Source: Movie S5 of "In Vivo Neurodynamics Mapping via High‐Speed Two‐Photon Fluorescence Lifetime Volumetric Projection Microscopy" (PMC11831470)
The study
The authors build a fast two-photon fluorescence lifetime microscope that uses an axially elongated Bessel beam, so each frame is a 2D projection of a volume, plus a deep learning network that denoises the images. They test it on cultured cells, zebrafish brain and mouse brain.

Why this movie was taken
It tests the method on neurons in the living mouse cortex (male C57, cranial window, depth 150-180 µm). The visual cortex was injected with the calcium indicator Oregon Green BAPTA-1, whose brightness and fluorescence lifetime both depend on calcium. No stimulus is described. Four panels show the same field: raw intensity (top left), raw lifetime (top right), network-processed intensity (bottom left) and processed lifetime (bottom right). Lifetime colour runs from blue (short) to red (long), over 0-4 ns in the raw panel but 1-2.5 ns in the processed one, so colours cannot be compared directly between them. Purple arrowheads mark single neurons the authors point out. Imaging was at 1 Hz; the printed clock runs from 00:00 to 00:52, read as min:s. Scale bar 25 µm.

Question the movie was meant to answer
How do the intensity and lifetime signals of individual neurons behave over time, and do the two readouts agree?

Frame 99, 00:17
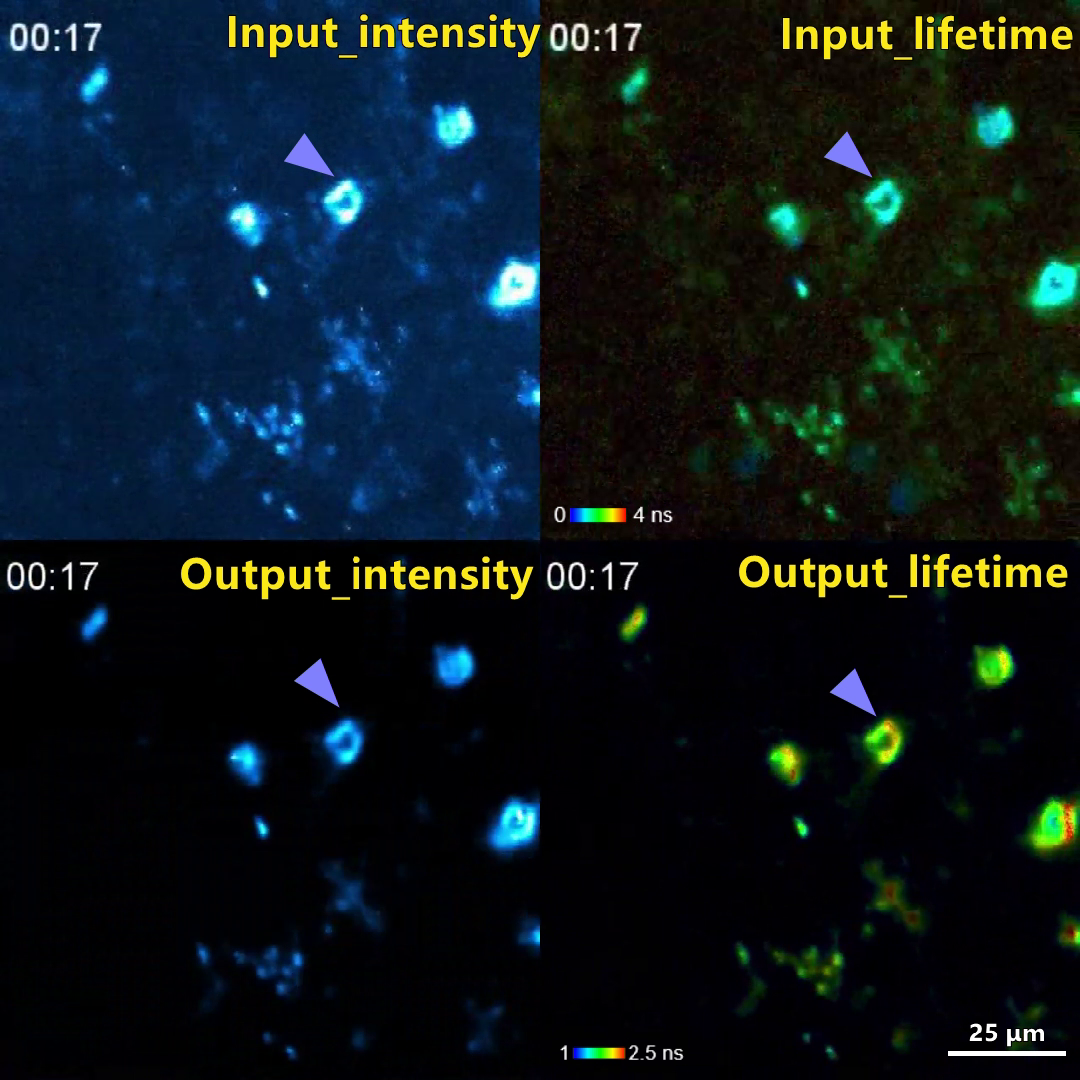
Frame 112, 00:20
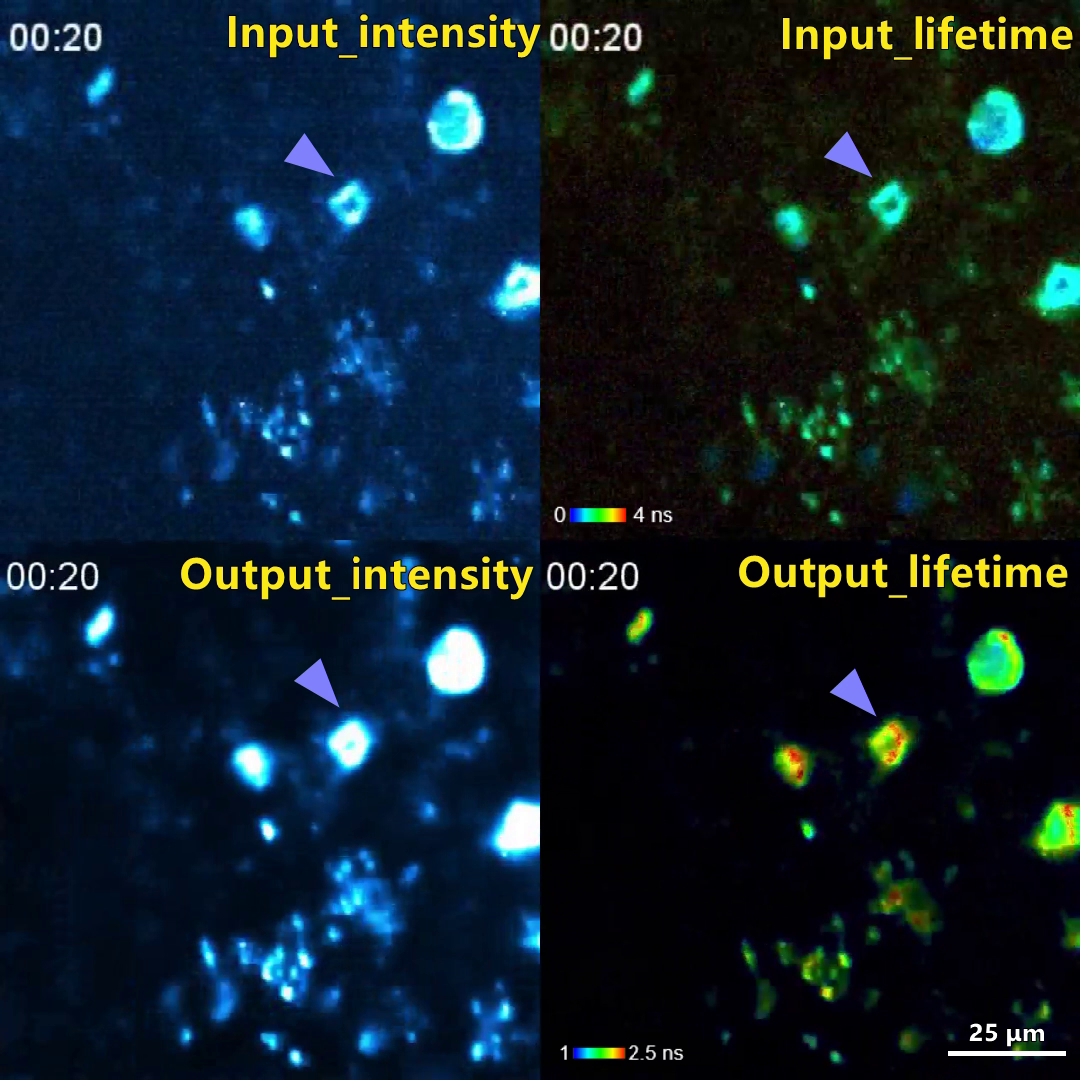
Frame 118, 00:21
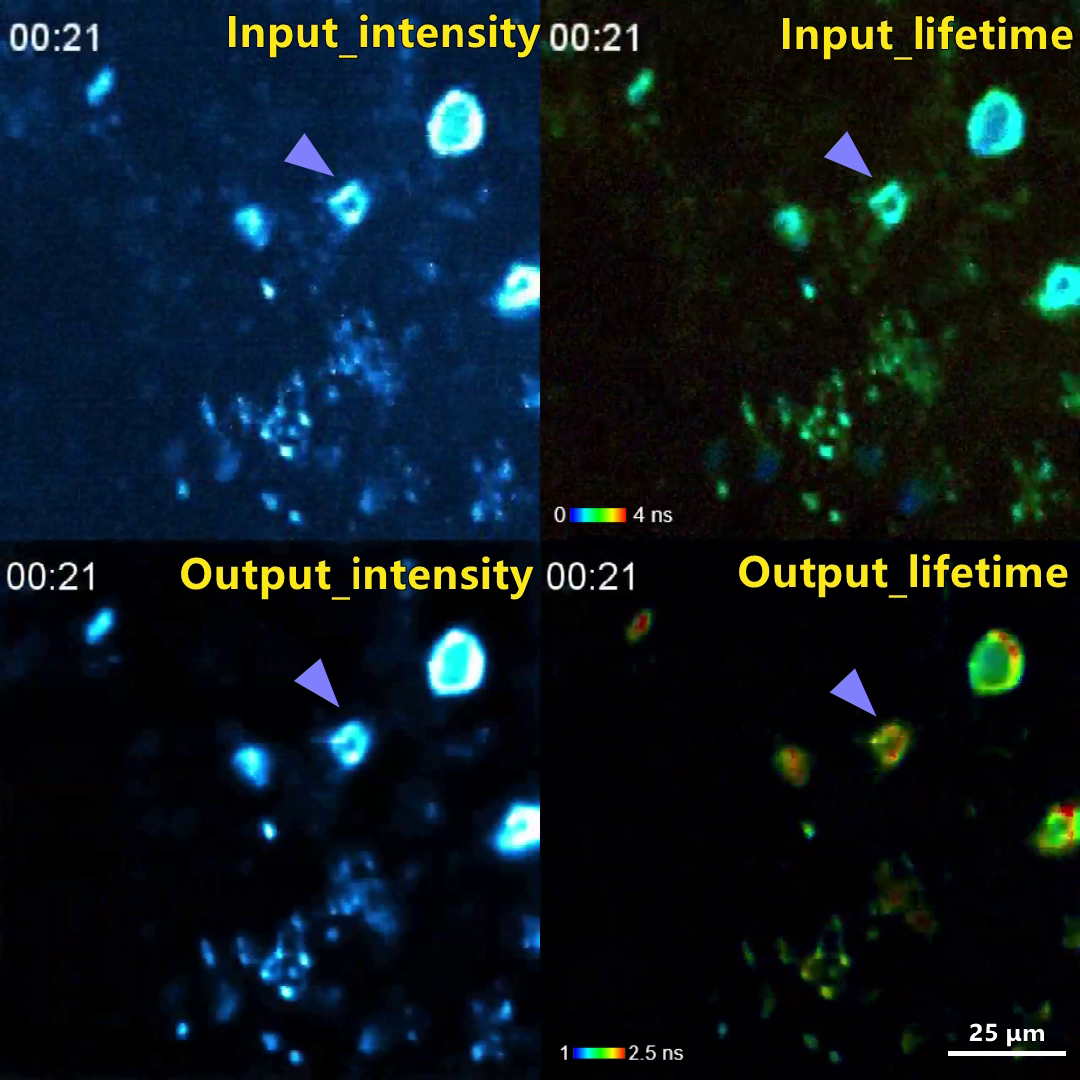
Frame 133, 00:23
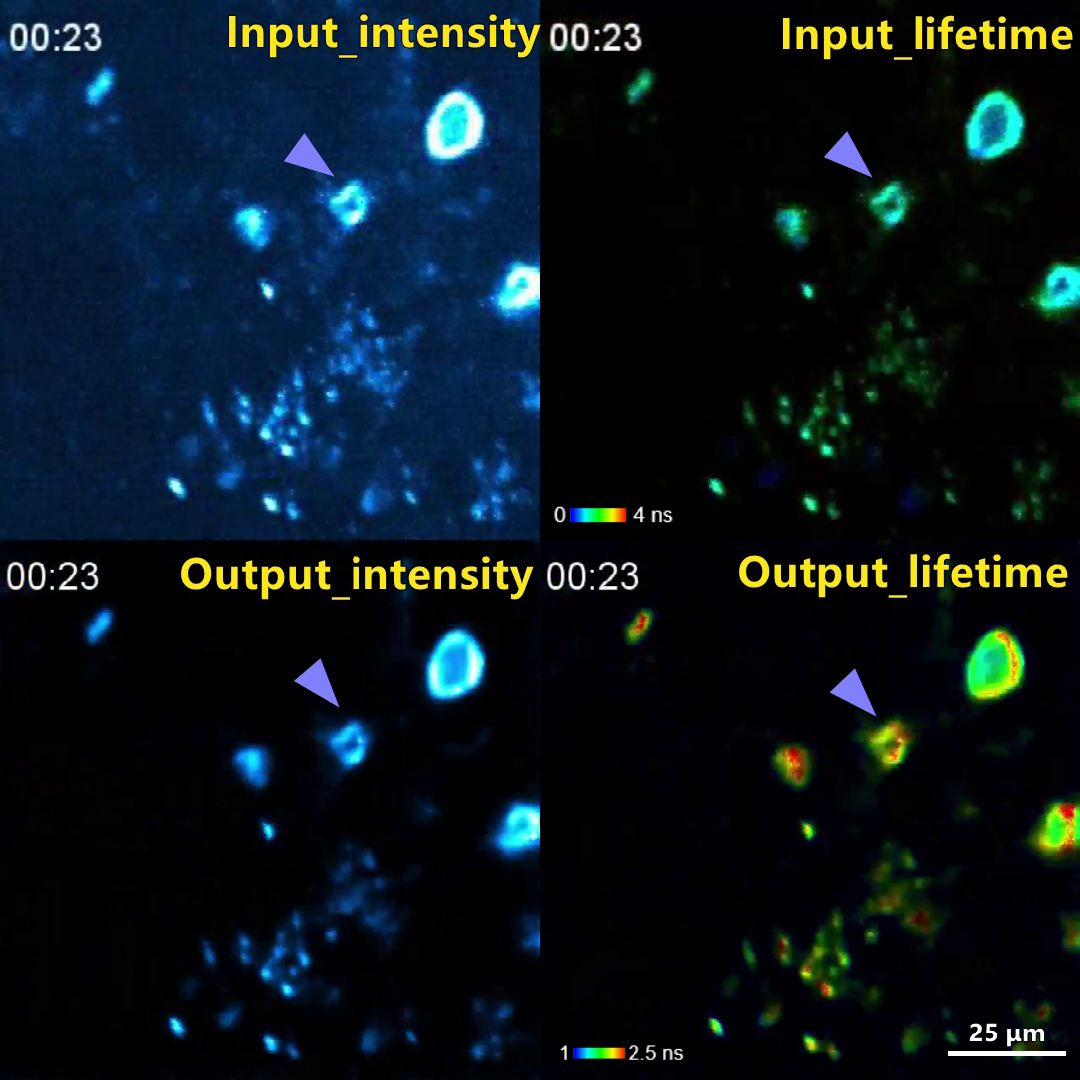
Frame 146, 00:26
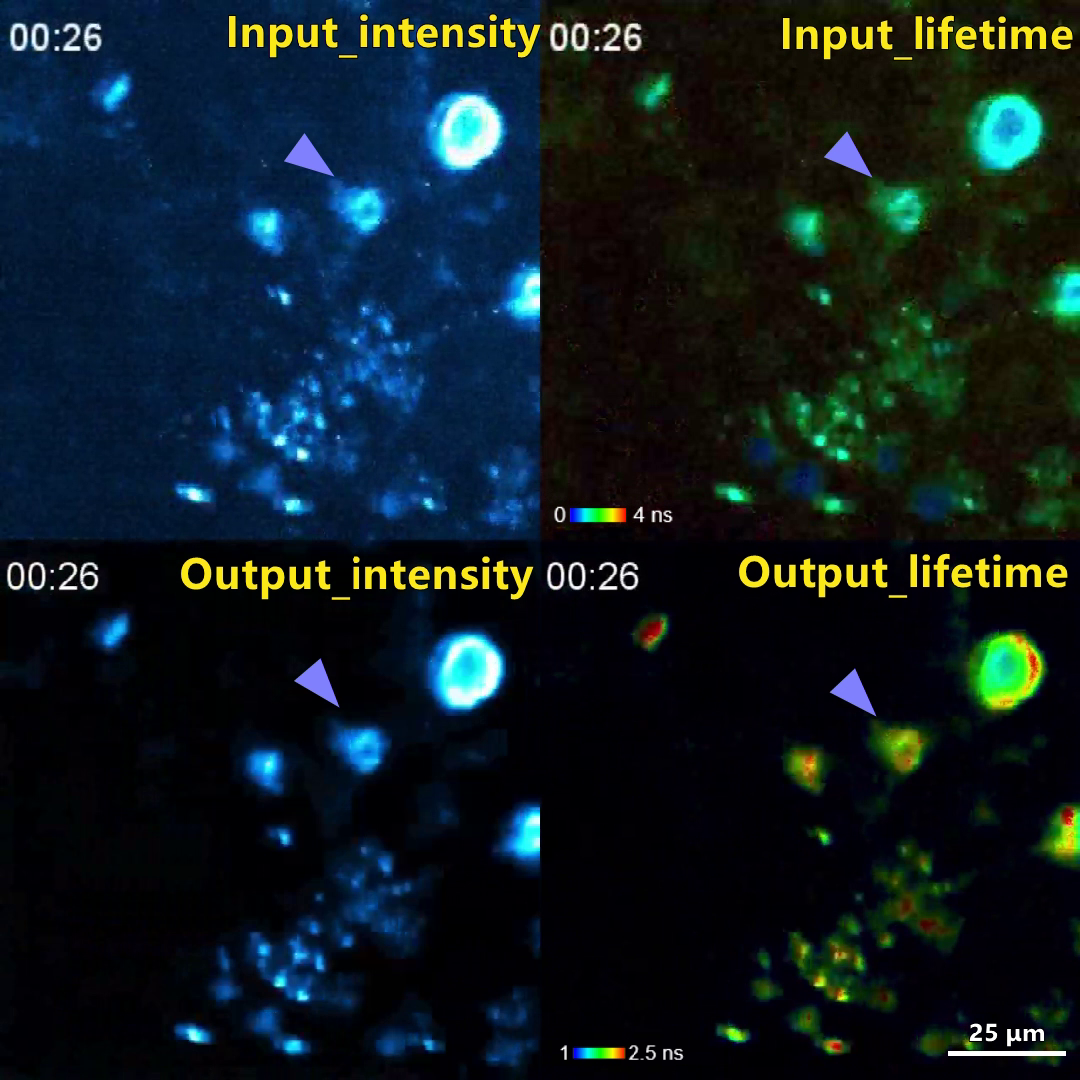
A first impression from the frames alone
One soma expands from a small spot to about 28 by 21 µm while neighbouring cells keep their size. Frames: the cell is a small spot at 00:00, a rimmed body of about 12 by 14 µm at 00:20, and a bright teardrop at 00:52. The arrowed cell and its neighbour, each under about 10 µm, keep their outlines after 00:30. Established: somata in upper layers of mouse cortex are usually around 10-15 µm, so the final size is unusual. Inference: drift through a tapered large cell can explain the early growth, but the late growth seems large for a depth change that leaves small neighbours unchanged. Osmotic or injury swelling, dye overload and optical spread of a very bright object are all possible.

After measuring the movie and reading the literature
Cell "growth" is probably depth drift, not swelling
One bright brain cell seems to balloon from a dot to about 28 by 21 micrometres in 52 seconds; the early part coincides with the tissue moving, probably bringing a large cell into view, but the last part happens while the rest of the picture is almost still, and no depth recording exists to settle it.

Seen: one cell beyond the arrowed neuron goes from a 5 by 3 µm spot to a 28.6 by 21.0 µm teardrop in 52 s. From 32 to 52 s its outline grows from 212 to 468 µm², while 2 of 2 neighbours hold their size. Clipping is heavy late, but the edge moves farther than its own width and the raw lifetime core enlarges.

Untested: the cause. There is no depth stack, and the one test that should tie growth to tissue movement failed: growth does not follow registered field change (rho 0.07 over 51 steps; 0.13 over 20 late steps).

Early growth is best explained by depth drift. The only lasting jump, 64 to 124 µm², falls at 19-20 s when the field is disturbed, and in 15-20 s sixteen patches appear and seven vanish against four and one in 0-5 s. The paper itself reports drift from respiration. A focus about 35 µm long also removes the reader's objection: small cells inside it can keep their outlines while a large cell at its end is progressively included (inference, consistent with PMC4032997).

Late growth is less certain. For drift, separate bodies brighten or change shape at the same time, although 1 of 5 objects measured stays flat. Swelling should push tissue outward: the arrowed cell, 28.6 µm away, moved -0.13 µm instead of +0.52, and the 42-52 s fit lies below full swelling with a synthetic control recovered at 0.79. But the left neighbour moved exactly as swelling predicts (+0.18 µm), and two of three fits cannot decide. Against drift, the cell gained 67 µm² in 46-51 s while the field changed no more than at 0-5 s, and late growth accelerates slightly.

In the mouse astrocyte movie 0 of 4 somata grow, but label and motion differ; no second OGB-1 movie exists.

Figure 5E, the only figure of this experiment, shows the cell small at 0 s and large at 25 s without comment; 5F follows another neuron.

Verdict: observation confirmed; depth drift with clipping about 85% for the first 31 s and 60% as main late cause; single-cell swelling 18% and brightening with clipping 17% remain open. I claim nothing beyond this one cell. Practical lesson: in a projection image, unchanged neighbours do not by themselves exclude depth drift.

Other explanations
1. Real acute swelling of one injured or dye-overloaded cell in the late phase: about 18%. For: late growth in a nearly still field; left-neighbour shift matches; final size above ordinary upper-layer somata (established knowledge); neuronal swelling over seconds to minutes is documented in spreading depolarization (PMC8536653). Against: arrowed cell not pushed and 42-52 s fit below full swelling (1 of 2 cells, 1 of 3 fits), assuming spherical swelling in incompressible tissue; signal rises with size.
2. Brightening and clipping/halo of a cell already in view as main cause of late growth: about 17%; near certain contributor. For: thousands of clipped pixels, a still field, signal rise. Against: contour moves 3.8 µm at unchanged edge width and the internal lifetime pattern enlarges, though that pattern may itself partly reflect detector overload (inference; untested).
3. Lateral drift or zoom: about 1%. Typical late shift about 0.7 µm.
4. Two overlapping cells, or dye entering an adjoining process: about 4%, inseparable in a 2D projection.

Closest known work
Nearest: PMC11831470 (opened), the source: same field, drift attributed to respiration, growth partly visible in 5E but not described.
PMC4032997, Theriault 2014 (opened): Bessel two-photon; signal is stable to z movement within a long focus, breathing and heartbeat can displace tissue by tens of µm, features can superimpose. Same: why neighbours inside the focus stay unchanged. Differs: no soma entering at the focus end.
PMC7318612 (opened): z-motion makes cortical structures change intensity, somata little for a few microns. Differs: single plane, synapses.
PMC8536653 (opened): review of fast neuronal swelling after ischaemia or spreading depolarization. Differs: known insults, many cells.
PMC10807873: title and abstract opening only.
Left as new: only a description of one cell's apparent growth; no new mechanism.

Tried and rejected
Half-maximum sizing from unsaturated data: impossible, display clipped; several levels and the lifetime panel used instead. Growth versus field motion: no correlation (rho 0.07, 0.17, 0.13), reported against drift. Field correlation between 33-52 s windows is high (0.89-0.94), also against strong late drift. Earlier patch comparison of 20 s (35 patches) with 2 s (8 patches) was not duration-matched and is replaced by equal 5 s windows; with fresh registration the 32-52 s count is 21 appearing, 17 vanishing. Registration failed for 25-30 s (returned 17 px shift), so that window's count is not used; 32-52 s registration is also approximate. The claim that the 26 s step added lasting area was withdrawn. Low-correlation near landmarks dropped. First script failed. Searches on photodamage and dye overload gave no matching case. Processed intensity was not used for size: its display scale jumps.

